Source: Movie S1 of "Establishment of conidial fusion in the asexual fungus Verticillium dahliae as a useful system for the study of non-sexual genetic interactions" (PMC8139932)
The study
The authors study somatic cell-to-cell fusion in V. dahliae at the stage of conidia (asexual spores) and germlings (germinated conidia), using static cultures in well plates and time-lapse live-cell imaging. They ask how it depends on growth conditions and genes, and what happens to the cell contents.

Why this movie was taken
It belongs to the basic description of how conidia and germlings of the reference isolate, 123V (wild type), interact. It is a single grey-scale transmitted-light view with no fluorescent marker visible. The routine assay uses conidia in water (pH 7.6) at 24 °C in the dark; the exact conditions of this movie, and the time since the spores were placed in water, are not stated. The printed clock runs from 00:00:00 to 08:30:00 h over 52 frames, which fits one frame every 10 min. No scale bar is visible in the frames supplied.

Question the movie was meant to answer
How do conidia and germlings grow and behave towards their neighbours over several hours, and what connections, if any, exist or form between them?

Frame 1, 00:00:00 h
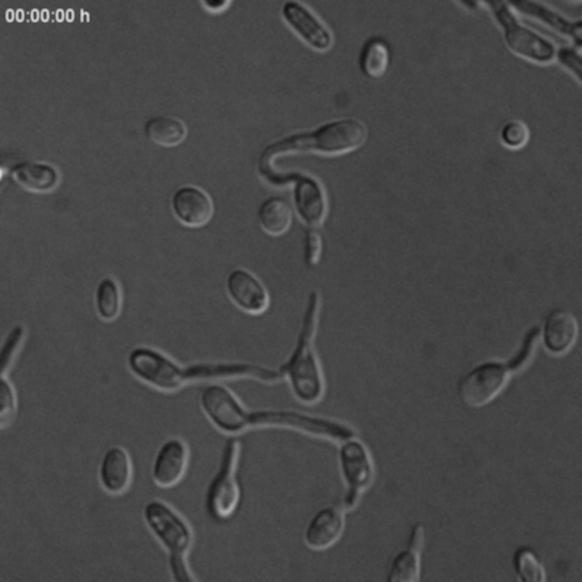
These are conidia, the asexual spores of *Verticillium dahliae*: small walled cells, usually with one haploid nucleus. A conidium germinates by fixing a pole and sending secretory vesicles there, so that new wall and membrane extend a tube. Some tubes explore; others run to a neighbour and fuse. In *Neurospora* and other fungi, such conidial anastomosis tubes home on each other by exchanged chemical signals, then dissolve the walls between them and join membranes, so that cytoplasm and sometimes organelles can pass. For a fungus with no known sexual cycle, fusion is a possible route to mixing genomes. The movie asks which cells grow, whether they steer toward partners, and whether they connect.

The population is already well under way and out of step. Many conidia are still smooth ovals without a tube, while others have become germlings. Several tubes end against another cell: one bends sharply back to reach a second germling, which carries a short tube of its own, and elsewhere three cells are linked in a chain, so contacts evidently preceded the recording. Contact alone does not show that the walls have opened. Near the centre, the short tube of that second germling and the tube of another germling point at each other across a gap, which makes them a good test of whether the tips home and meet.

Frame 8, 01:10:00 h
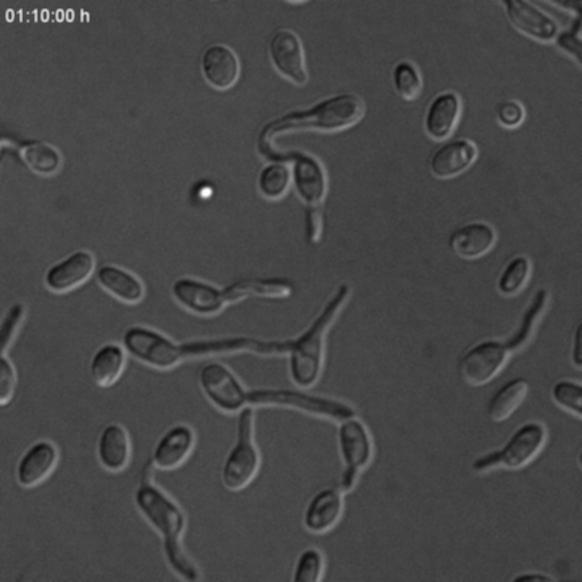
Germlings are making short-range connections while loose conidia drift past. At the lower left, a germling that already had one tube draws almost into contact with a neighbouring conidium by about 00:30. A small point rises from its bare pole at 00:50, a link spans to the conidium by 01:00, and the two cells are then farther apart than when they touched, as if the growing link had pushed them. The germling has probably set up a second growth site facing that neighbour, as expected for a conidial anastomosis tube, although the conidium could have contributed. Nearby, another germling's tube comes to abut a cell in the chain, right beside the base of that cell's own tube.

Cells are also still settling. A small round conidium closes up against the tube of the bent pair within twenty minutes, and two germlings, one above the centre and one at the lower right, drift in and then stop, so they probably become stuck to the surface. The conidium beside the right-hand tube floated off within ten minutes, and that tube went on to lengthen by about a third without it.

The facing central tips I proposed as a homing test have not approached. The lower cell pivoted in the first ten minutes, turning its tip away, with little visible elongation.

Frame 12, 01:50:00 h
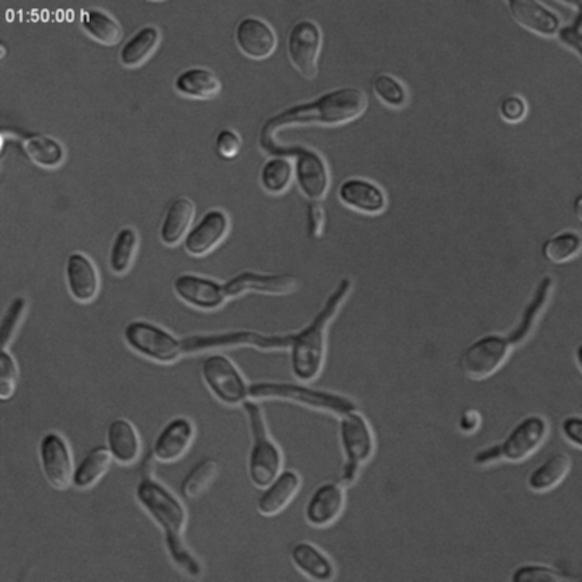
Free tubes slow down while the germlings hold the links they have. The right-hand tube gains about another tenth by 01:30 and then stops, and other free tips, including the upper central one, scarcely advance. The bridge at the lower left persists while unattached conidia come and go around it, so it is a lasting attachment rather than a chance meeting. The germling hanging from the chain gives a mechanical test: late in the interval its body swings sideways, yet its tube tip stays held beside the base of the neighbour's tube, like a hinge. The tip must adhere there, probably through wall-to-wall bonding. Its contacting end also begins to look thicker and slightly bent, so new growth at the junction may be helping to swing the cell. Whether the walls have opened is still unresolved, since pale compartments, probably vacuoles, shift within cell bodies but none visibly crosses a junction.

The teardrop-shaped conidium near the top may be pushing out a short, blunt germ tube at its narrow end, though it also turned. Most loose conidia remain smooth ovals, and even those that briefly touch do not stay together, so proximity alone is not enough to connect cells.

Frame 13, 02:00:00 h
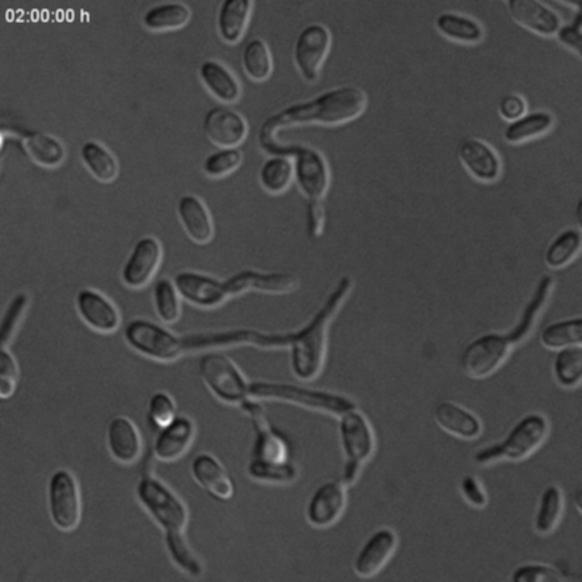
The germling hanging from the chain is being levered about its attached tip. Its body has tipped out of the focal plane, which makes it look bright and foreshortened, so that brightness is not a change in its contents. A loose conidium now lies across its free end and may have pushed it, and currents could do the same. A third possibility is growth: a short, dark, bent piece now lies between the straight tube and the neighbour, which could be new tube made at the junction and forcing the cell aside, though the tilt makes this hard to judge. The junction still holds beside the base of the neighbour's tube, which supports the hinge-like anchorage described earlier. It transmits force, as bonded walls would, but that does not show a shared cytoplasm.

Elsewhere the bridge at the lower left and the other links hold while unattached conidia are reshuffled around them. Other free tubes show no clear extension over these ten minutes. The teardrop-shaped conidium has turned without lengthening, so its narrow end is not yet convincing as a growing germ tube.

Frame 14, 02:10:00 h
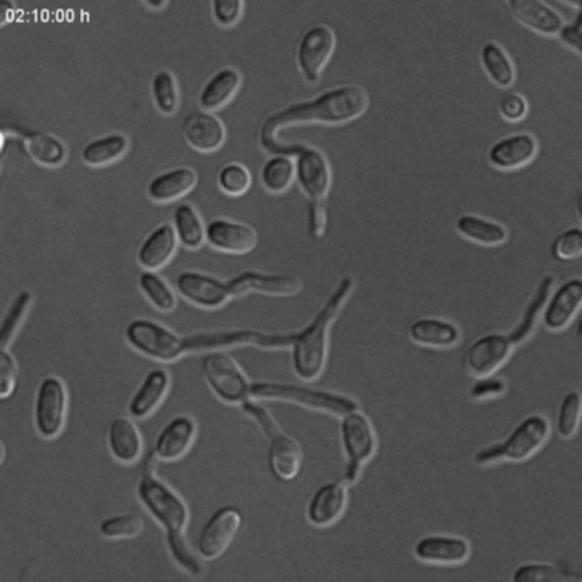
The hanging germling has dropped back into the focal plane, but it has not returned to its old position. Its body looks like an ordinary oval cell again, now swung well to the side, and its tube keeps a bend close to the contact, with a dark, angled piece joining it to the neighbour. The conidium that lay across its free end is gone, so a passing push alone would not easily explain why the new posture remains. Growth of a short piece of tube at the junction fits better, though the bonded wall could also have been bent for good. Its tip still holds beside the base of the neighbour's tube after being tipped and released, so the bond is strong.

At the lower left, the loose conidium that crowded the bridge has moved off, and the linked conidium stays at the end of its short tube. A small round conidium beside the upper bent pair also keeps its place and shifts slightly with them. It may adhere there, but no tube joins them visibly.

Free germ tubes show no clear extension, so this interval mostly tests existing links. It still does not show whether cytoplasm is shared.

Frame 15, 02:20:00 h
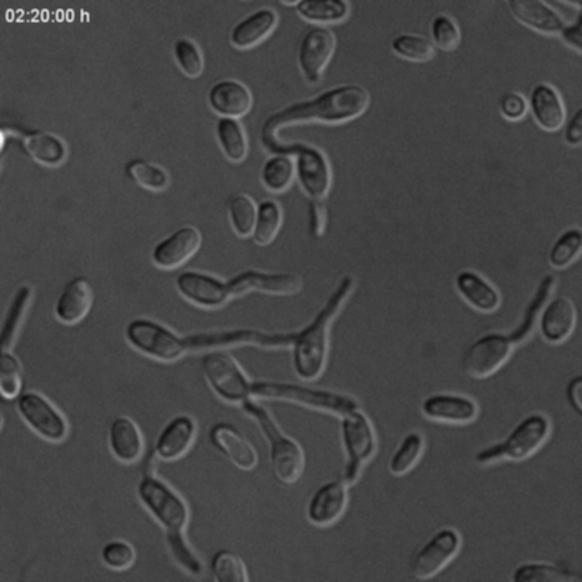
Two populations are now sorting by adhesion. Nearly all the smooth, ungerminated conidia have changed places, and the loose group touching beside the upper central germling has broken up. Fungal conidia have no flagella, so currents or Brownian motion probably carry them, and their brief contacts form no bond.

Germlings stay put, including unlinked ones such as the right-hand cell and the upper central one, which had drifted in early and then settled. They probably stick to the well surface through their walls. In *Fusarium oxysporum*, spores and germlings likewise become adhered over hours, and homing and fusion depend on it (PMC5937734). This tempers an earlier inference: keeping an arrangement does not by itself prove that cells are bonded to each other. The hanging germling remains the better evidence. It stays swung aside, and its tube, from the contact round the bend to the neck, is now about a quarter longer than before the swing, so the junction has probably added new tube.

The small round conidium beside the bent pair and the teardrop-shaped cell also resist the reshuffling, so each is probably anchored, to a neighbour or to the surface. The teardrop's narrow end has not lengthened. The left-edge tube is just beginning to advance; other free tubes show no clear extension, and no new link is evident.

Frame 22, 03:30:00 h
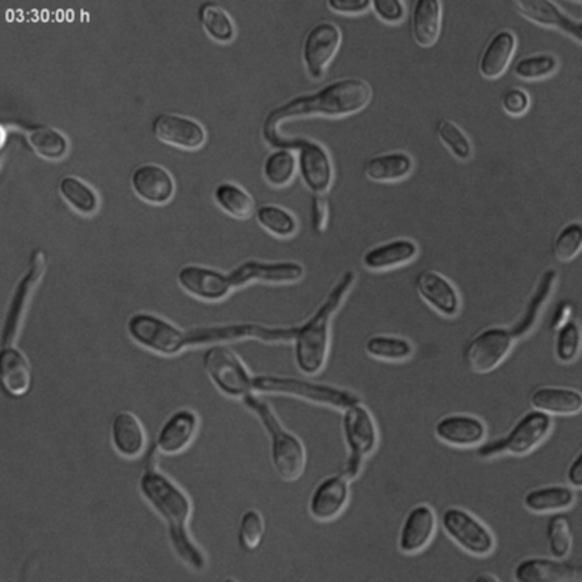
Tube growth is now very uneven across the population. The germling at the left edge is the only clear grower: its tube becomes roughly half again as long from neck to tip, with the gain already apparent by about 03:00. Its tip ends away from any visible partner, so this looks like exploratory extension rather than homing, although some of the gain may come from the cell tilting and shifting into view. Other free tubes, including the upper central and right-hand ones, barely change length, so their tips have probably paused, perhaps because conidial reserves are limiting.

The bent pair, the chain and the lower-left bridge all persist, without visible transfer of contents. Adhesion does not require a germ tube: the smooth conidium beside the bridge and the small round cell near the upper right hold their places while loose conidia turn over. That qualifies my earlier two-population picture. The teardrop cell still has not extended, which argues against active germination there. Conidia now touching the lower-right germling are recent arrivals, not established links.

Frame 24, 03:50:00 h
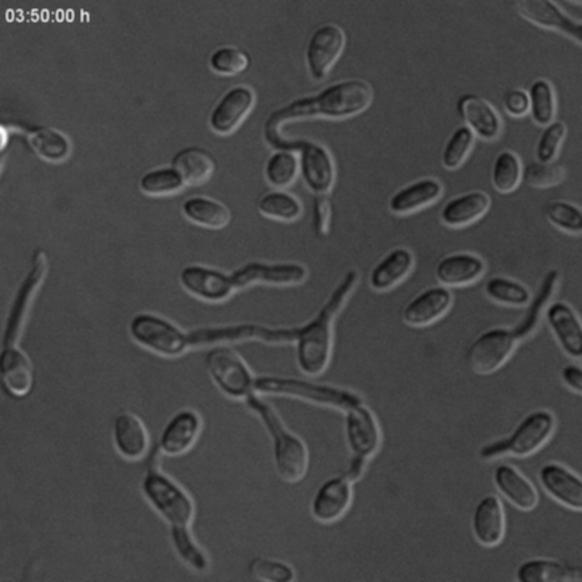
The attached germlings are now in a lull: no free tube clearly extends and no new link forms. Even the left-edge germling, the one clear grower in the last note, ends at the same length, so its extension was a limited burst. Its tip has probably paused like the others, though twenty minutes is short for cells growing this slowly.

The loose conidia, by contrast, turn over almost completely, and many now gather between the central cells and the right-hand germling. Those touching the lower-right germling left within ten minutes, confirming that they were not bonded. Others now lie close to the right-hand tube, yet it neither bends nor branches toward them. If fusion signalling works here as in *Neurospora*, both partners may need to be competent and close for long enough, which drifting spores rarely manage.

The bent pair, chain and lower-left bridge persist. Pale, probably vacuolar compartments change shape within several linked cells, suggesting living, active cytoplasm, but none visibly crosses a junction.

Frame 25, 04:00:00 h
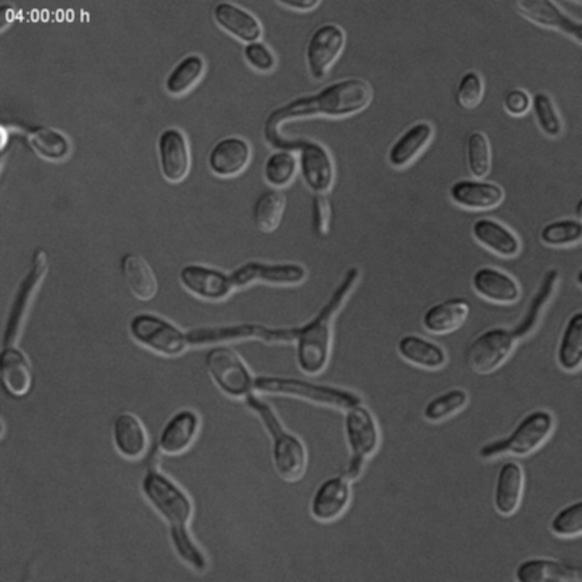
The germlings remain largely in their lull, and the loose conidia again come and go without bonding. Only the central germling's free tip edges forward, by less than half a tube's width, too little to call growth from this step alone. The spores that lay close to the right-hand germ tube have moved away, and the tube kept its length and course. Their nearness therefore gave neither adhesion nor a visible growth response, although ten minutes is too short to rule out a slow chemical signal.

The small round conidium near the upper right stays put while its neighbours change, so the surface probably holds it rather than a partner. The one beside the bent pair also stays, while the spore below it is displaced or replaced.

The bent pair, chain and lower-left bridge all hold. In the hanging germling, a pale oval compartment, probably a vacuole, is now more distinct, though a slight focus change could contribute. Nothing visibly crosses its junction, so the link is still shown only to be mechanical.

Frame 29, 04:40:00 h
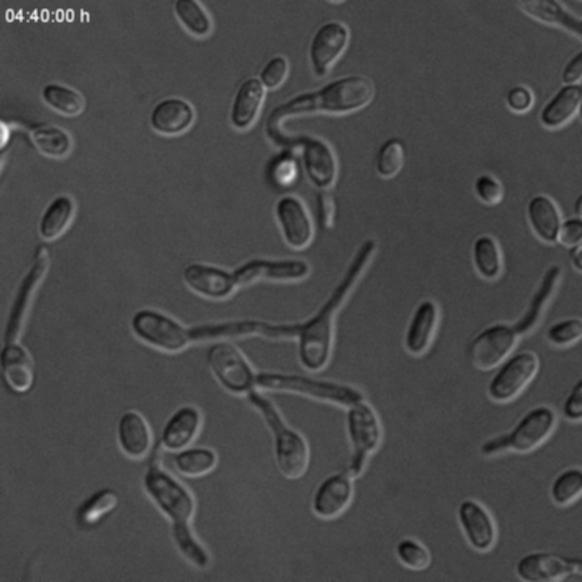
The lull breaks in two places. The central germling, whose flank is met by the long tube of its left-hand neighbour, is extending its own tube by tip growth. The free tip advances in every ten-minute step, making the tube roughly half again as long while its body barely moves, so this is real elongation rather than tilting. Vesicles are probably feeding wall and membrane to a polarised tip. The tip meets no partner, so growth looks exploratory. A contact on its side evidently does not stop a germling growing; whether the neighbour supplies material through it is unknown.

Meanwhile the small round conidium that had lain against the bent pair since early in the recording gains a visible link. From about 04:20 a short dark stalk spans from the bent tube to the conidium, and by 04:40 the cell has been pushed off the tube and tipped up, hence its brightness. The stalk is probably a conidial anastomosis tube formed where the two walls already touched; which cell made it is not clear. Like the lower-left bridge, it separates the partners as it lengthens.

Other links persist, other free tubes hardly lengthen, and loose conidia keep turning over without bonding.

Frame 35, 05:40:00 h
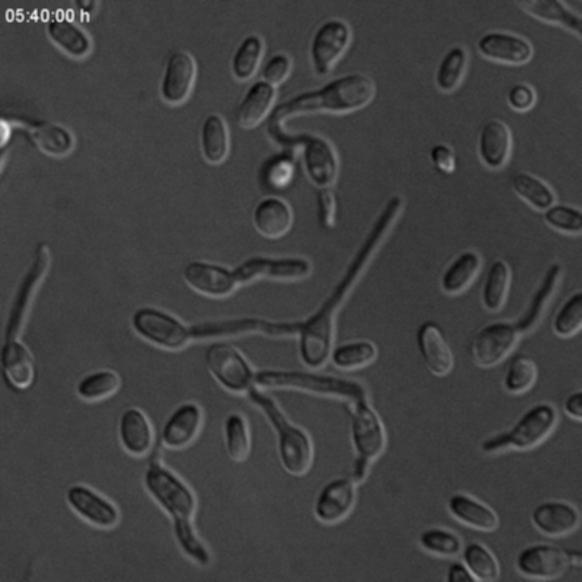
One of the oldest contacts, within the chain, now opens out into a bridge. Until 05:20 the tip of the upper germling's long tube lay flush against the right-hand member. From about 05:30 that member moves away from the tip, and by 05:40 a short dark stalk spans the new gap. The conidium below is carried along by the same distance, so its junction passes on the push. The stalk is probably new tube growing at the contact, from either cell. This repeats what happened at the small conidium beside the bent pair: touching first, then a link that pushes the partners apart.

The central germling keeps elongating, and its tube gains a little over half its length in the hour. Tip growth is fastest in the first half hour, then slows to roughly half that rate. Most other free tips stay paused, so this burst reflects the cell's own state more than shared conditions. The neighbour whose tube meets its flank shows no visible emptying, so a supply through that contact remains a guess.

The oval conidium and its small companion above the bent pair swing around each other yet stay together, with no tube visible between them. Pale compartments, probably vacuoles, rearrange in the chain and the lower-left germling. Nothing visibly crosses a junction.

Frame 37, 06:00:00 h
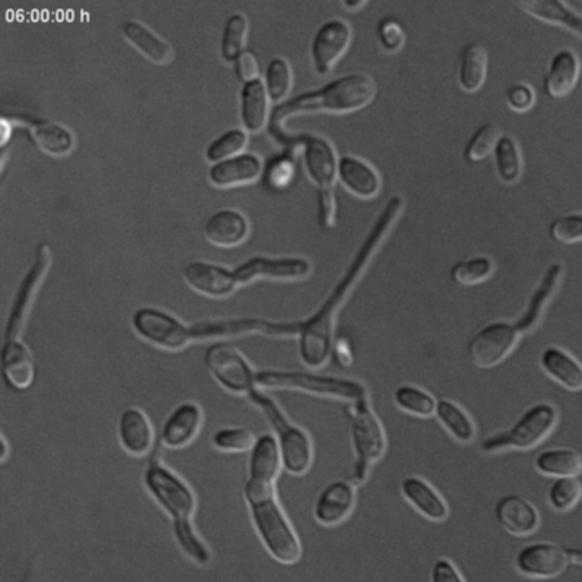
The central germling's growth burst has ended. Its tip holds the same position through both ten-minute steps, so after slowing over the previous hour it has now paused, like the other free tubes. Limiting reserves could explain this. If the neighbour at its flank does supply material, that supply was not enough to sustain extension.

In the chain, the new stalk between the long tube's tip and the right-hand member lengthens a little more and is almost at a standstill by 06:00. Growth at such a junction is therefore brief, over within about half an hour.

A multi-compartment body, two long parts joined by a short pale segment, drifts in and comes to rest against the hanging germling. It arrived already assembled, so it could be adhered or fused conidia, or one germling divided by septa.

Above the bent pair, two oval conidia and the small one between them swing as a string without separating, so the adhesion there probably includes three cells. Other loose spores turn over. The bent pair and lower-left bridge persist; vacuole-like compartments shift within cells, but no passage across a junction is visible.

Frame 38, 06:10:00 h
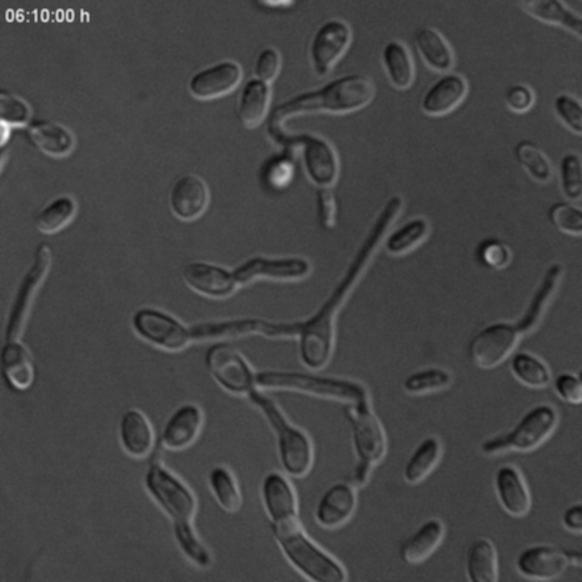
The linked germlings stay paused while drifting cells again show which contacts are real bonds. The central germling's tip has not advanced for another ten minutes, although a smooth conidium now lies right beside it. That fits a halted growth site and no immediate response to a neighbour.

The multi-compartment body slides along and past the hanging germling, so its resting contact there was not a flank bond. It moves as one unit with its pale middle segment intact, so its parts are firmly joined, whether by septa, adhesion or fusion.

The string above the bent pair needs correcting: the upper oval is no longer joined to the small cell, so a three-cell bond was probably too strong a reading. The small cell and lower oval swing but stay together.

The bent pair, chain and bridge persist. In the conidium at the chain's lower end, pale vacuole-like compartments remain either side of a darker band, without visible transfer to its neighbour.

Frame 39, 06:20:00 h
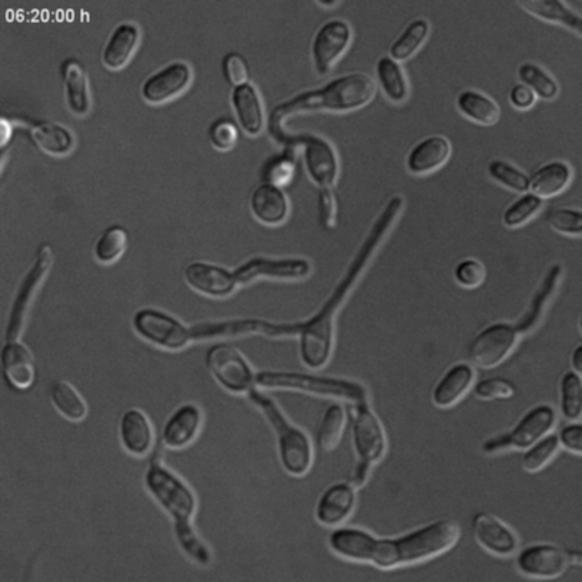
The germlings remain paused and keep their links while the loose conidia are reshuffled once more. The central germling's tip still has not advanced. The conidium beside it has left without bonding, so that brief nearness drew no visible response.

A conidium seen end-on has come to lie against the bright small cell below the bent pair. It may simply have drifted there, and no tube joins them yet.

The multi-compartment body has turned and drifted below the chain, still in one piece. Its short middle part now looks like a rounded compartment with a boundary at each end. This favours cross-walls or closely joined cells over one undivided tube, though the body's new orientation may simply make the boundaries clearer.

At the upper left edge, a covering conidium has moved off, exposing a thin tube between an oval cell and its out-of-focus neighbour. That connection was unmasked, not newly formed.

Three conidia on the right now meet end to end without visible tubes. Similar contacts have not lasted, so this is probably chance. The small cell and its oval partner above the bent pair swing aside together, supporting adhesion. No transfer across any junction is visible.

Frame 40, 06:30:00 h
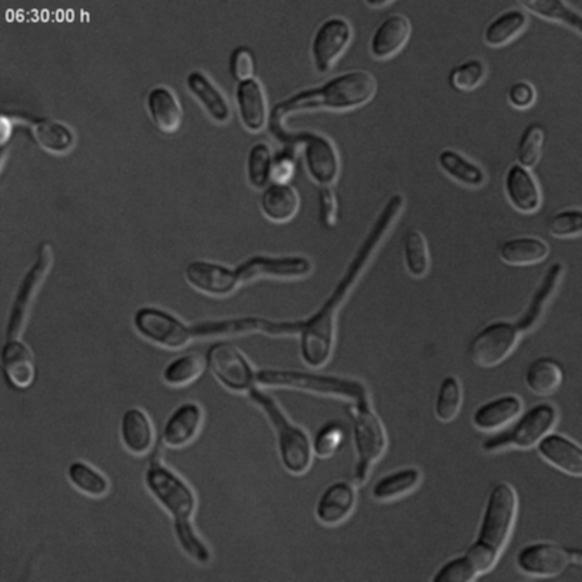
The linked germlings stay paused and hold their connections, while the clearest possible change is inside the chain. In its right-hand member, the pale rounded compartments visible ten minutes ago have given way to a more even, finely granular interior, with no obvious change in cell size. Its vacuoles may have fragmented or moved out of focus; a slight tilt could look similar. The conidium below keeps its dark band and flanking compartments, so nothing shows that contents passed between them.

The multi-compartment body has rotated and drifted toward the lower right with the angle between its long parts almost unchanged, so it is stiffly joined at the middle segment. That favours bonded or shared walls over loose sticking, without separating septation from fusion.

The end-to-end trio on the right has broken up, confirming a chance contact. Another oval now touches the chain's upper germling, so far without a tube. The small cell and its partner above still swing together. The central tip has not advanced.

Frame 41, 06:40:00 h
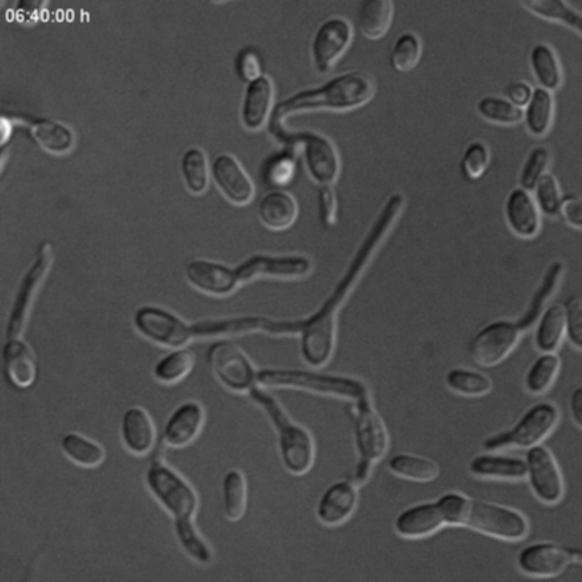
The linked germlings remain paused, and the multi-compartment body gives the best new structural evidence. It has swung round fully into view with its bend retained, and a straight, sharp boundary now separates the short middle compartment from one long part, as a cross-wall would. This strengthens the case for septation or a closed wall between bonded cells there, though it does not reveal how the body formed. Its middle now looks dark instead of pale, but shading changes with orientation, so that says little about its contents.

In the chain's right-hand member, small pale spots now appear in rows, which fits vacuoles split into smaller compartments rather than lost, although focus could contribute. The conidium below keeps its dark band, with no visible transfer.

The oval touching the chain's upper germling has pulled away, so it was not bonded. Loose conidia now crowd the right-hand germling, whose tube neither lengthens nor bends toward them. The central tip also stays put, and the small cell and its partner above still move together.

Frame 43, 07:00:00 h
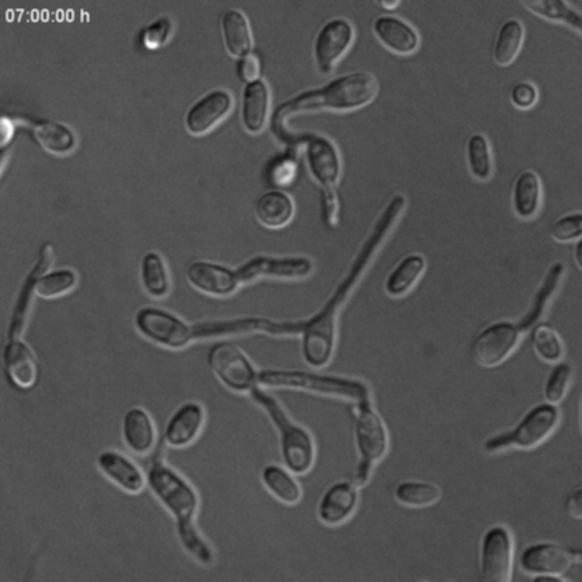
The linked germlings stay paused, but their cytoplasm keeps reorganising. In the chain's right-hand member, the rows of small pale spots give way to a smoother interior with a larger, elongated pale area. Small vacuoles may be merging again, which would make the earlier granular look a reversible remodelling, though focus or tilt could contribute. The conidium below keeps its dark band, so this change shows no transfer.

The small cell above the bent pair swings with its oval partner, then has another oval at its opposite end. Whether this is the cell that detached earlier is unknown, so a weakly adhesive pole or chance contact both fit.

The multi-compartment body drifts out past the lower edge, its cross-boundary still visible on the way, and its history stays unresolved. Loose conidia now touch the left-edge tube and the lower-left germling's flank, with no tubes yet. The ovals lined up between the two right-hand germlings also show no tube, and the central tip has not advanced.

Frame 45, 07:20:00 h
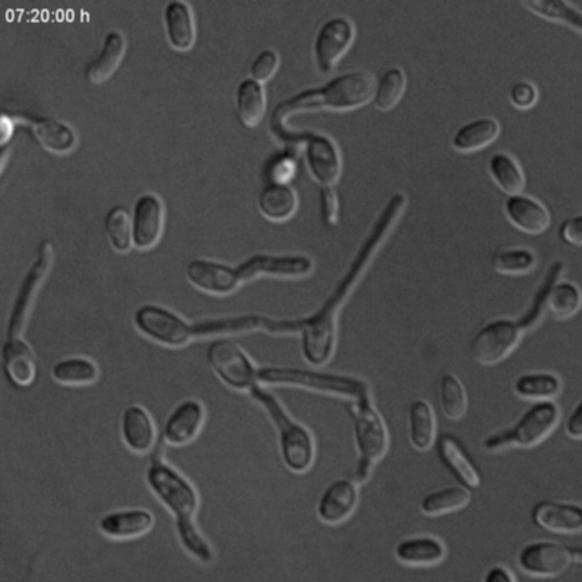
The linked germlings stay paused, and the drifting spores again separate lasting bonds from chance contacts. The ovals touching the left-edge tube and the lower-left germling's flank leave within ten minutes, and the row between the two right-hand germlings breaks up, all without tubes. The bridge, with its smooth companion conidium, persists alongside the chain and the bent pair.

Above the bent pair, the upper oval swings with the small cell for ten minutes, then is gone, while the small cell and its lower oval stay joined. These two probably share a durable wall bond, whereas the small cell's other pole holds partners only briefly. Chance contact is therefore less likely for that second pole, though still possible.

Below the pair, the end-on conidium that arrived against the bright small cell at about 06:20 is still there an hour later, while other spores have turned over repeatedly. It is probably sticking to that cell or to the surface. Vacuole-like compartments still shift within the chain, without visible transfer. The central tip has not advanced, and the spore now beside the right-hand tube draws no visible bend.

